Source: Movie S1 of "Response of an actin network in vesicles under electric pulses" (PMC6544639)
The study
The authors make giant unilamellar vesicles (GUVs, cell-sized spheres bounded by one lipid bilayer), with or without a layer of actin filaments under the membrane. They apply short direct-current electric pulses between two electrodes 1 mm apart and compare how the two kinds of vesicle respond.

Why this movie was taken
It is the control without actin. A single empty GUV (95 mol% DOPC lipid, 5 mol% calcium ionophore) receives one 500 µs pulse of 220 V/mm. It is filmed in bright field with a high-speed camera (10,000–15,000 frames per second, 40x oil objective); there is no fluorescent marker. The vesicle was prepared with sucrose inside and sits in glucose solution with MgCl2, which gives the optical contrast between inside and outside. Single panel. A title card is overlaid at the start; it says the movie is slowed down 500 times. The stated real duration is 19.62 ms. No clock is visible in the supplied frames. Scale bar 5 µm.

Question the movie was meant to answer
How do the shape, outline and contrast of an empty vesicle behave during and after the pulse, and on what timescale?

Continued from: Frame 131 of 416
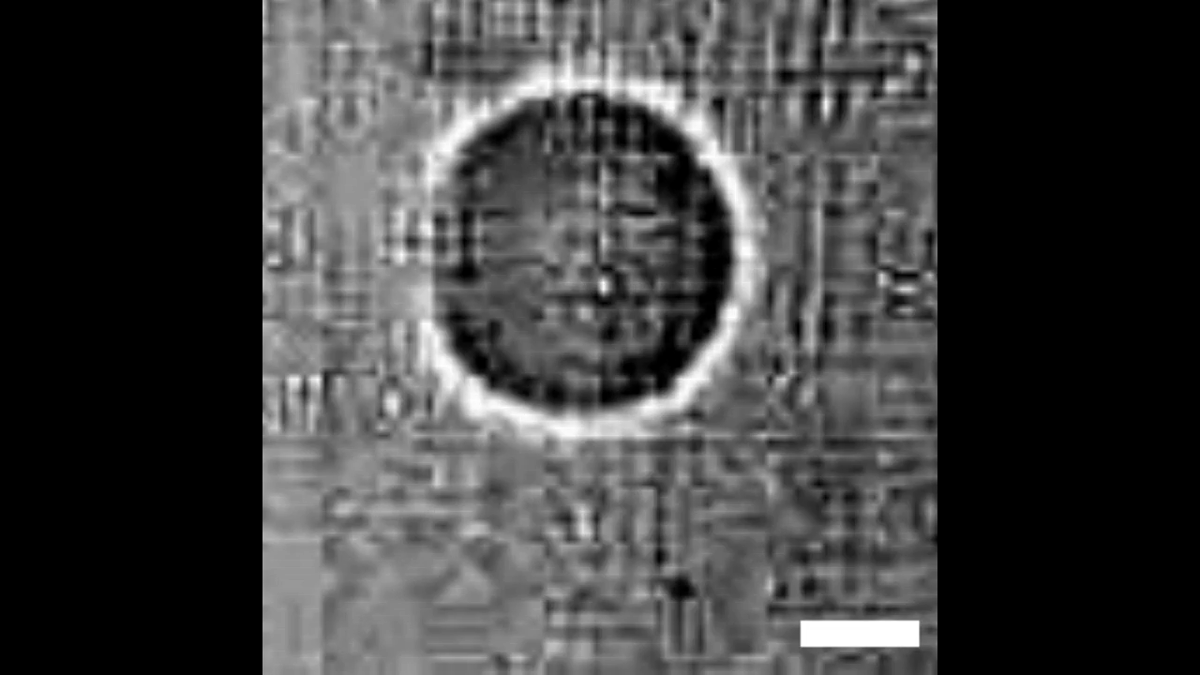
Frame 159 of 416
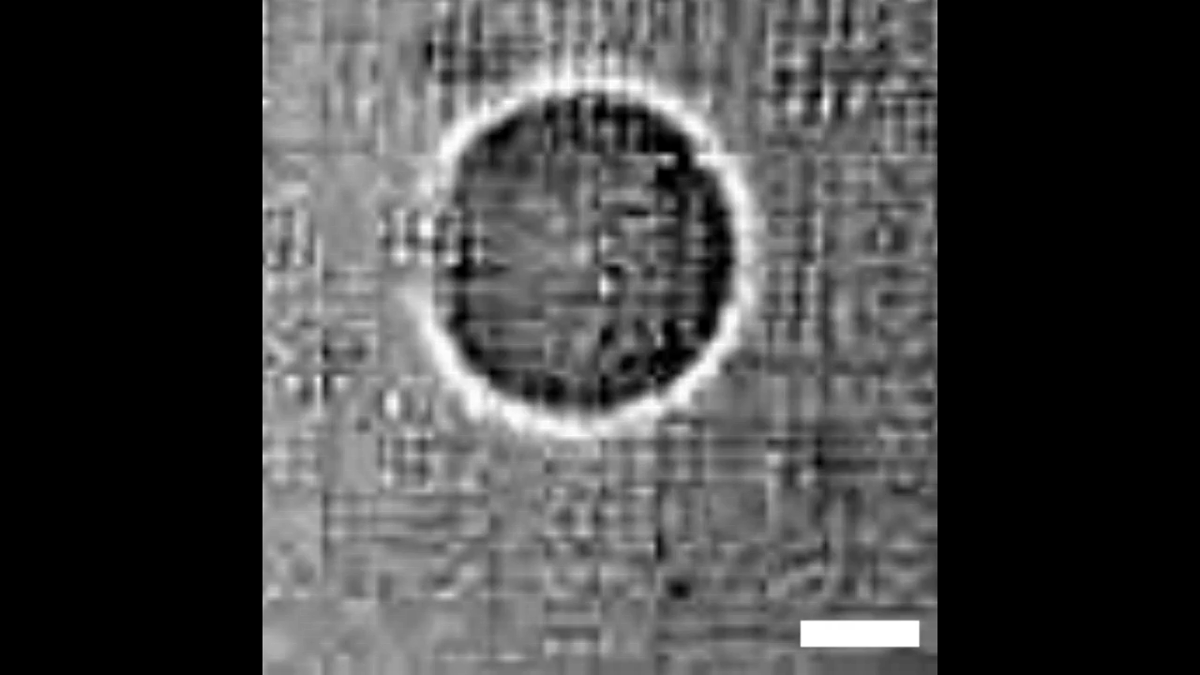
The break at the vesicle's anode pole is now long-lived and at about its widest. Over roughly 1.5 ms the halo stays weak across a stretch of about 4 µm, thinly filling in and clearing again, while the lower shoulder softens into a smoother curve and the cathode-facing wall stays sharp and nearly still. A weakness that keeps the same place and width for this long is best explained by a large pore. In other work, pores 0.5–5 µm across in pulsed PC vesicles stay open for tens of milliseconds (PMC8188222), with membrane tension holding them open and the cost of their exposed edge closing them. A folded or tilted membrane remains possible, and compression also distorts this region.

The body supports some fluid loss. Its width has returned to the resting diameter, while its length stays about 5–6% below it. If it is symmetrical about the field, it holds about 5% less volume than the original sphere, and a few percent less visible membrane.

The faint brightness outside the pole is still present, as expected if sucrose solution is leaving, though defocused membrane could look alike. The dark band persists elsewhere, so most sugar is still inside.

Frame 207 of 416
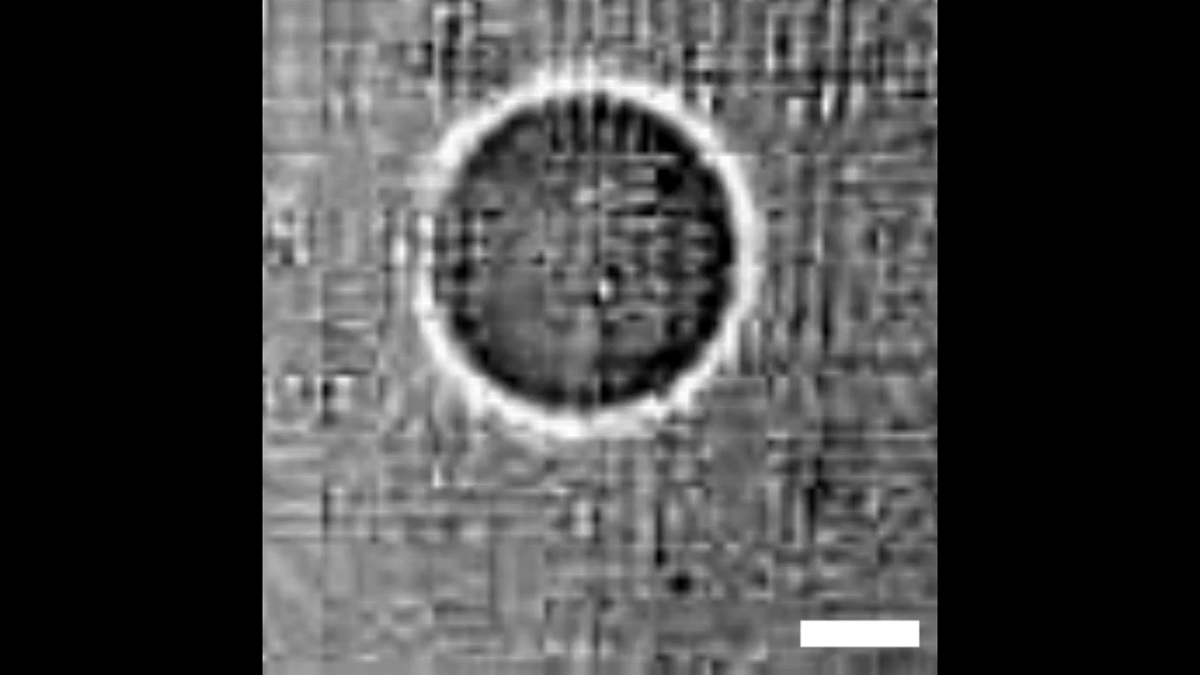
The vesicle is rounding again after its stall, as the break at its anode pole begins to close. Over about 2.6 ms the cathode-facing wall moves outward by roughly 0.1 µm, the body narrows slightly across the field, and the shortening falls from about 5.5% to less than 4%. The anode-facing wall becomes more convex and its lower shoulder merges into the arc.

The weak stretch of halo shrinks from about 4.3 to 3.5 µm, and its average brightness recovers a little, though it still flickers. The faint brightness outside the pole has gone. In the standard picture, a pore grows, pauses at its maximum, then shrinks slowly as fluid leaks out and its edge pulls it shut (PMC9710609). Slow closure and renewed rounding at the same time fit that sequence, since a smaller leak would let tension act on the whole membrane again; the link is a guess.

The dark interior keeps a definite edge even at the gap. That does not argue against a wide pore: by my estimate, diffusion through a 4 µm opening would drain only about 0.3% of the sucrose per millisecond. Local mixing behind the gap could explain the paler dark band there.

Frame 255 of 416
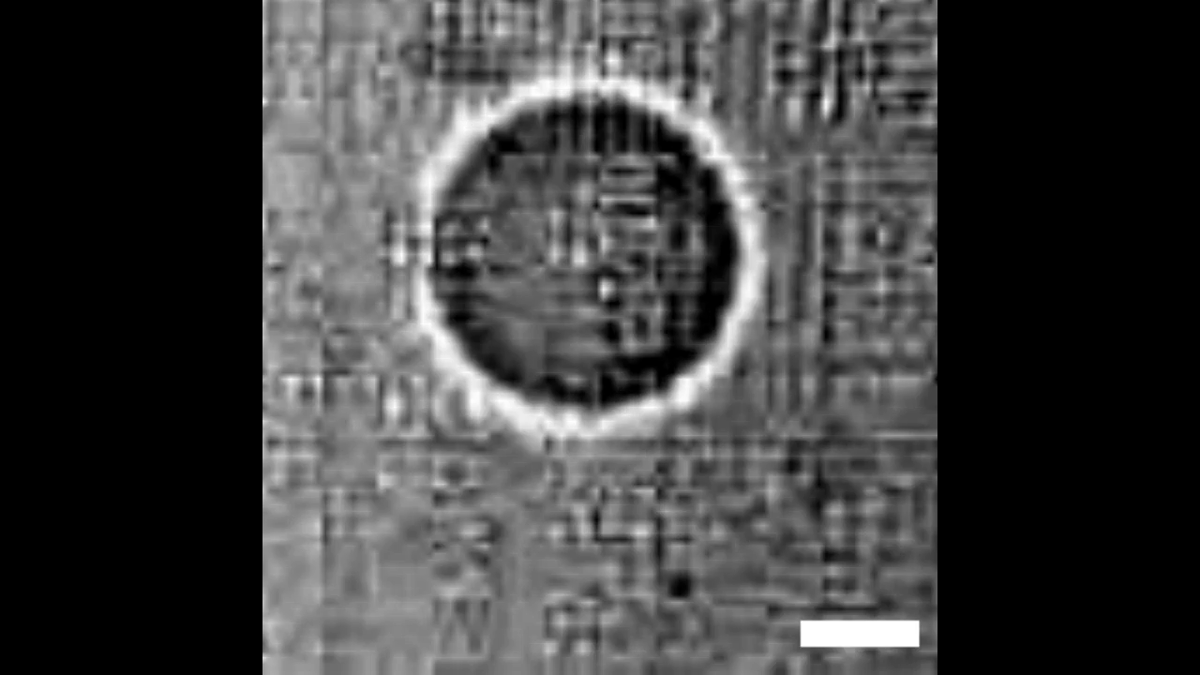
The vesicle keeps rounding while the break at its anode pole narrows. Over about 2.6 ms the cathode-facing wall moves outward by another 0.1 µm, and the shortening along the field drops from just under 4% to about 2%. No single pair of images shows this, because the rim flickers, but the trend is steady and in one direction. The fluid bilayer is therefore still moving toward a sphere, about 10 ms after the pulse reached it.

At the anode pole the halo still frays and flares, yet on average it brightens, and the weak stretch shrinks from about 3.5 to 2.2 µm. A pore closing under its own edge tension should shrink slowly like this, with the surrounding solution's viscosity setting the pace. A tilted membrane swinging back into line could also restore the halo, but would not obviously take this long.

The interior is still paler toward the anode, but so is the background outside, and it already was before the pulse. Uneven illumination therefore explains much of that difference, and overall contrast shows no clear loss of sucrose.

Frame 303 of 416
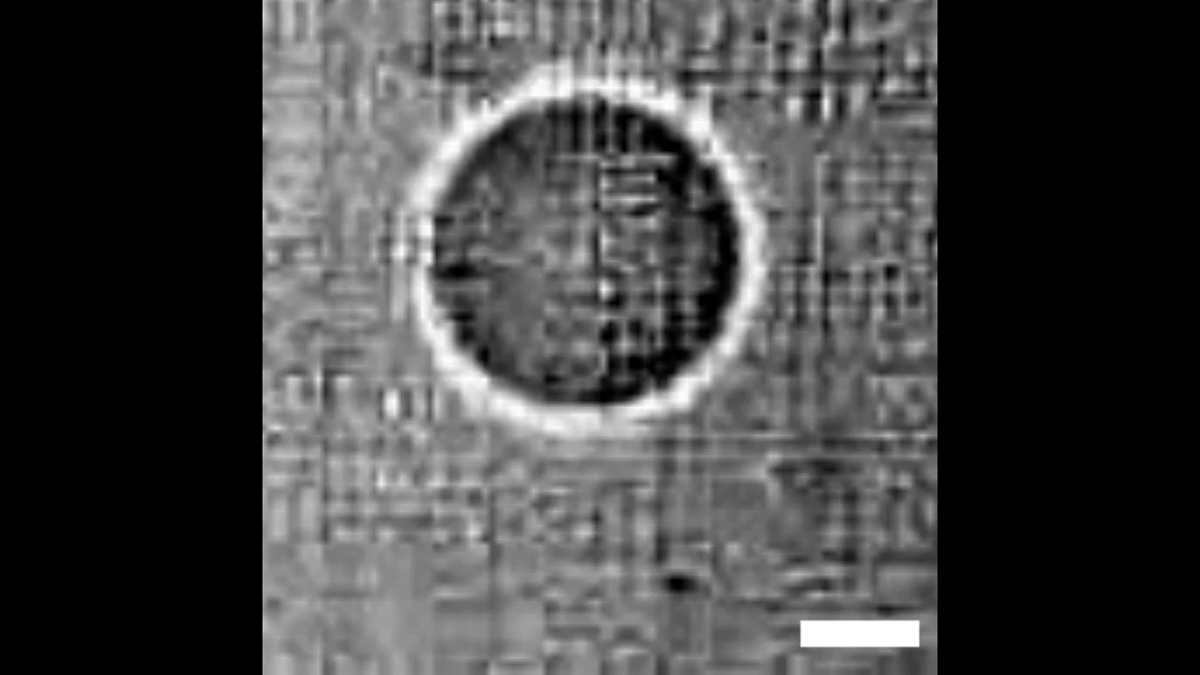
The vesicle completes most of its rounding in this interval. Over about 2.6 ms the cathode-facing wall creeps outward by less than 0.1 µm, and the shortening along the field falls from about 2% to about half a percent, close to what the flicker of the rim allows me to measure. This supports a response in stages: fast flattening and filling of the dent around the pulse, a stall of several milliseconds, then slow rounding.

The anode-facing halo flares twice beside the old gap, but it keeps brightening on average, and the weak stretch narrows from about 2.2 to 1.3 µm. The last few images show a thin, nearly continuous line. Rounding and closure have progressed together, as they would if an open pore had kept the membrane slack. That would fit a pore that is small or closed by now, though compression still distorts this spot, so I cannot date any resealing.

The interior stays dark with a definite edge between 12 and 13 ms after the pulse reached the vesicle. Most of the sucrose is therefore probably still inside, as expected even for a pore micrometres wide, because the route out is small compared with the volume behind it.

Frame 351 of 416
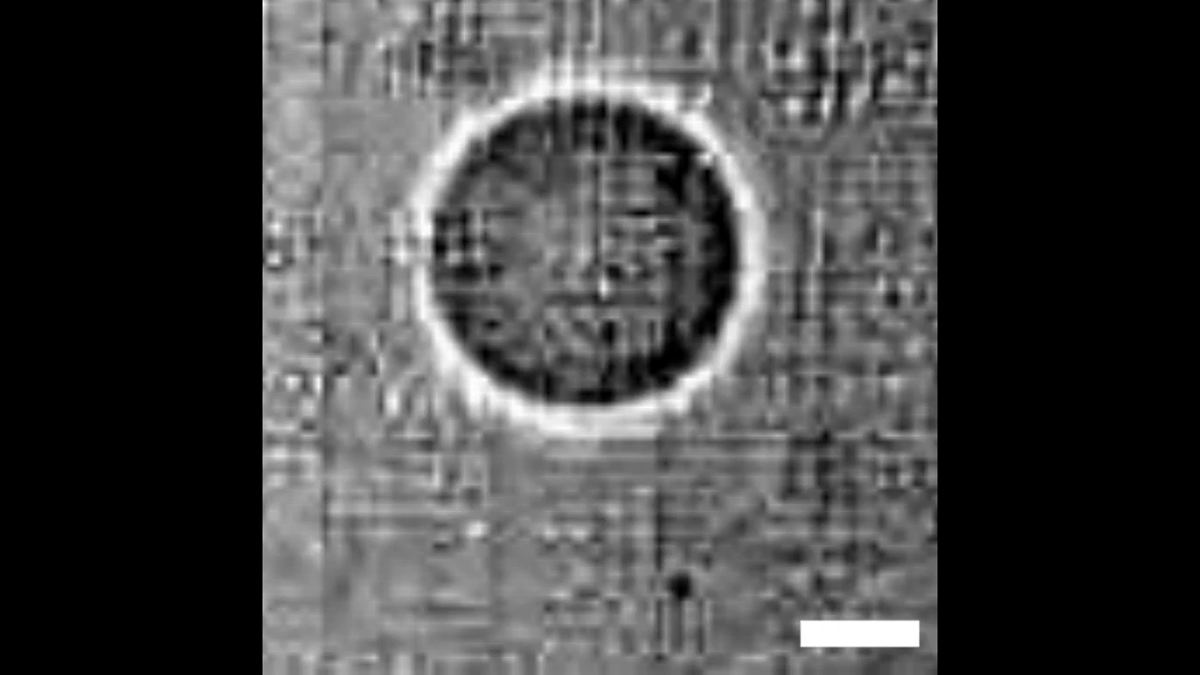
The vesicle has now settled in shape, while its anode pole finishes mending. Over about 2.6 ms its length and width come to agree within 0.5%, so no shortening along the field can be measured. With electric stress long gone, nothing visible is still driving deformation. The round outline and the lack of clear undulations suggest that little slack membrane remains, although a small excess could be hidden by image noise.

The halo at the anode pole is almost restored: the weak stretch falls from about 1.3 µm to less than half a micrometre. The dark band just inside that wall deepens at the same time. Compression makes both flicker, but their averages move together, so the sharp optical step between sucrose and glucose is being rebuilt at this pole. That fits a pore resealing, or one already closed and a membrane smoothing over, better than continuing leakage.

The interior stays dark with a definite edge about 15 ms after the pulse reached the vesicle. Bulk sugar exchange is not seen; slow leakage cannot be excluded.

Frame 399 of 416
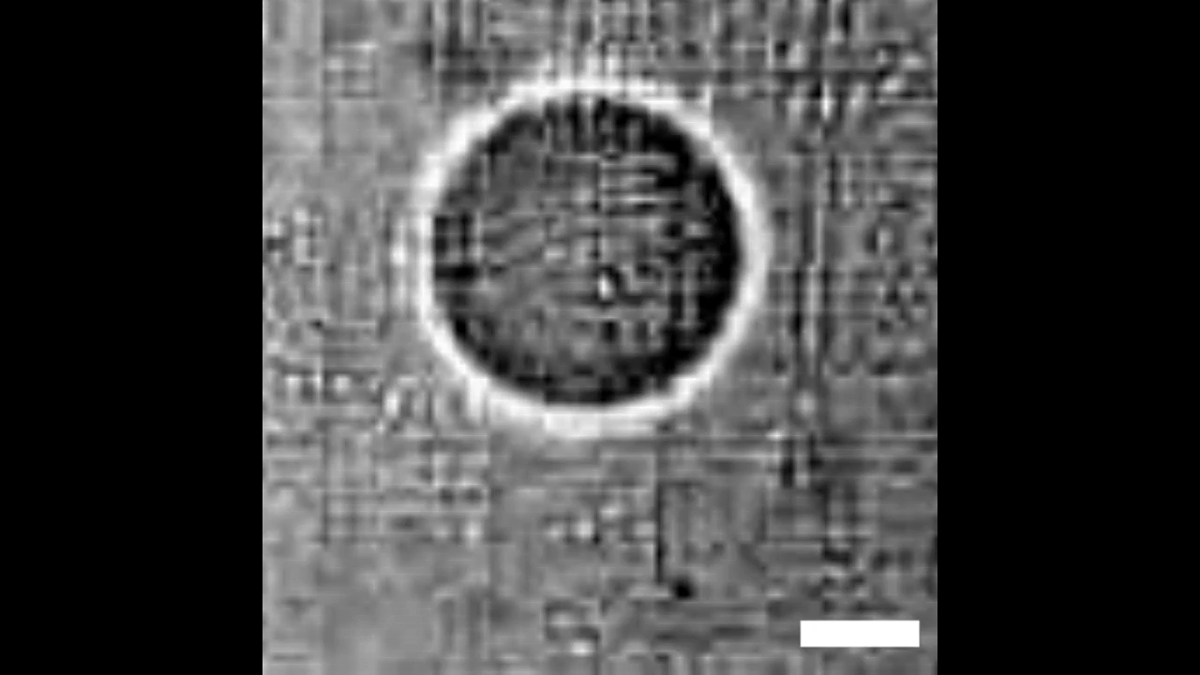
The vesicle has stayed at its settled shape for another 2–3 ms, with its fluid bilayer holding a constant size and a near-circular outline. The small kinks along the cathode-facing rim shift from image to image without building up, so they are not resolvable undulations.

The vesicle has not regained its original size. Its fitted diameter is about 2% below the pre-pulse value, against scatter between images of only 0.1–0.2%. The cathode-facing wall rests about 0.35 µm inside where it began. A 2% smaller sphere has about 4% less membrane area and 6% less volume, so some solution probably left and some lipid was shed or folded out of sight. In other work, electroporation of fluid vesicles comes with large pores and lipid loss (PMC5859178).

The anode-facing halo is now a thin, nearly continuous line through the old gap, close to the brightness of the rim elsewhere. Its lasting continuity favours a membrane that has closed or holds only unresolved pores.

The dark interior keeps its edge roughly 18 ms after the pulse reached the vesicle. This shows that most sucrose remains, but it does not rule out an earlier wide pore, which would have let only a few percent escape by diffusion.

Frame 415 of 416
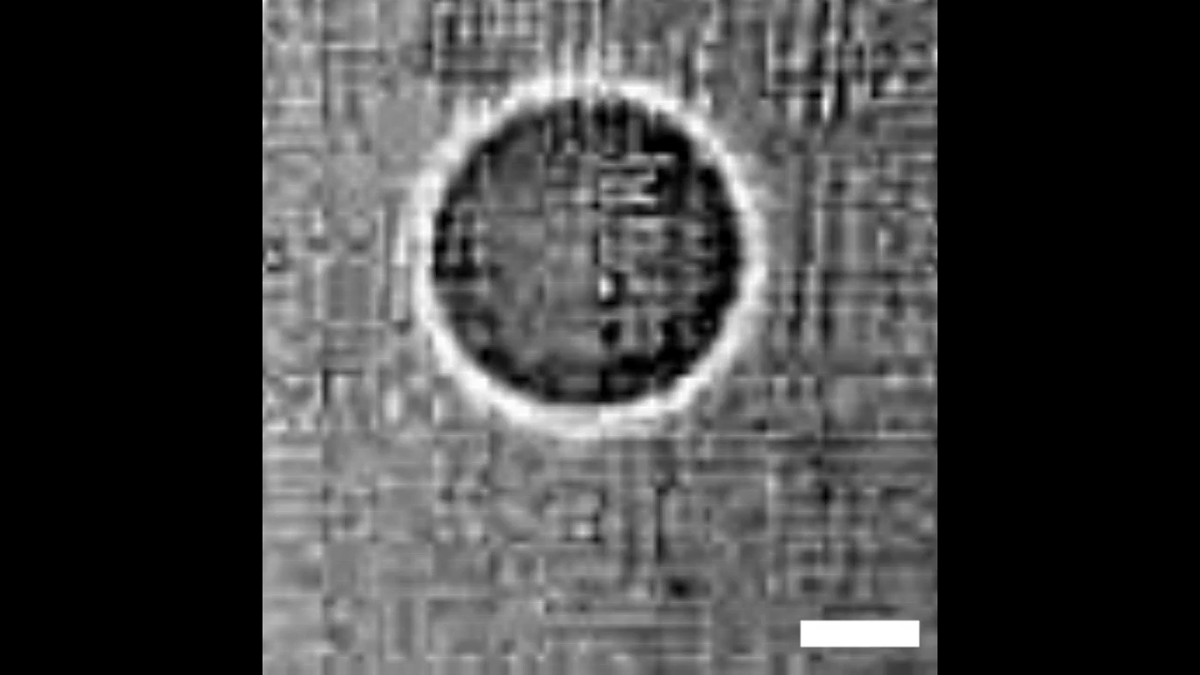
The vesicle has not visibly changed over this last interval, roughly 0.9 ms, so its bilayer ends the movie as a closed, near-circular shell with no measurable difference between its length and width. The halo through the old anode-facing gap is continuous and now as bright as on the cathode side. The interior remains dark with a definite edge about 19 ms after the pulse reached the vesicle, so most of the sucrose has probably stayed inside.

For this actin-free membrane, the flattening and dent appeared within the pulse, and the dent filled in the next 1–2 ms. A stall at about 5% shortening followed, while the halo at the anode pole opened to about 4 µm. Rounding and the return of that halo then went on together over some 10 ms. That sequence fits a large pore that opened, relieved the membrane's tension and resealed, though bright field cannot prove it.

The shape returns fully, as a fluid bilayer with no shell should allow. The size does not: the vesicle is still about 2% smaller across than before the pulse.

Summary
An empty GUV is a fluid, insulating bilayer enclosing sucrose. The field charges it most at the poles facing the electrodes, with no actin shell to resist the resulting stress. The vesicle began as a closed, steady sphere about 13.4 µm across. During the 500 µs pulse it became a rounded square, then its anode-facing wall caved in while the cathode-facing wall flattened less. In other work, salt outside makes pulsed vesicles flatten along the field (PMC8188222), which probably explains the flattening.

The dent filled within 1–2 ms, but the vesicle stalled at about 5–6% shorter along the field until roughly 5 ms. Meanwhile the anode-facing halo weakened over a stretch that widened to about 4 µm, then narrowed steadily and closed by roughly 15–18 ms. The vesicle rounded as this gap shrank, and no shortening was measurable by about 13–15 ms. It ended about 2% smaller in diameter, so it probably lost some solution and some visible membrane. The interior kept a dark, definite edge to the end, about 19 ms after the first deformation, so most sucrose stayed inside. A large pore that opened and resealed explains these changes best.

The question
The movie answers most of it. Shape: the empty vesicle squares and dents within the pulse (frames 54–60), fills the dent quickly (77–101), stalls (101–159), then rounds over milliseconds (159–303) to a circle that persists. Outline: the halo fails locally at the anode pole, most strongly around frames 131–159, and is continuous again by frames 351–415. The progressive widening and closing make compression alone unlikely, but a tilted membrane is not excluded. Contrast: no bulk loss is shown. By my estimate, diffusion through a pore this size would remove only a few percent of the sucrose, so kept contrast does not argue against a pore.

No clock is shown; times assume evenly spaced images about 0.11 ms apart, which the stated duration supports. The onset delay and the exact end of the pulse are unresolved. One vesicle gives no measure of variability. In the paper's actin movie (S2) the halo shows no lasting gap, but that pulse was 130 V/mm, so the comparison is not matched.

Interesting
1. The anode-facing membrane deforms more than the cathode-facing membrane, and the halo fails there (frames 57–159). Poration or ion entry may differ between poles. I am fairly sure of the asymmetry, but unsure of its cause; in related vesicles, pores were seen on both sides (PMC5859178). Reversing polarity and varying MgCl2 or the ionophore, across many vesicles, would test it.

2. The halo gap widens after the pulse, then closes over about 10 ms. In other work, pores in pulsed vesicles grow, hold, shrink slowly and then shut, and an edge tension near 40 pN sets the slow closure in PC membranes (PMC9710609). Treating the gap as a pore gives roughly 20–60 pN, depending on the brightness threshold, which is consistent. I am confident that the gap is real and moderately confident that it is a pore. Fast imaging of a membrane dye, with a small fluorescent tracer outside, could test it.

3. Rounding stalls, then resumes as the gap shrinks (frames 101–303), leaving a slightly smaller vesicle. An open pore could keep the membrane slack by letting fluid out. I am confident of the tail and of the shrinkage, and less sure of the link. Setting the starting tension by micropipette aspiration, and comparing pulses below and above the poration threshold, would test it.

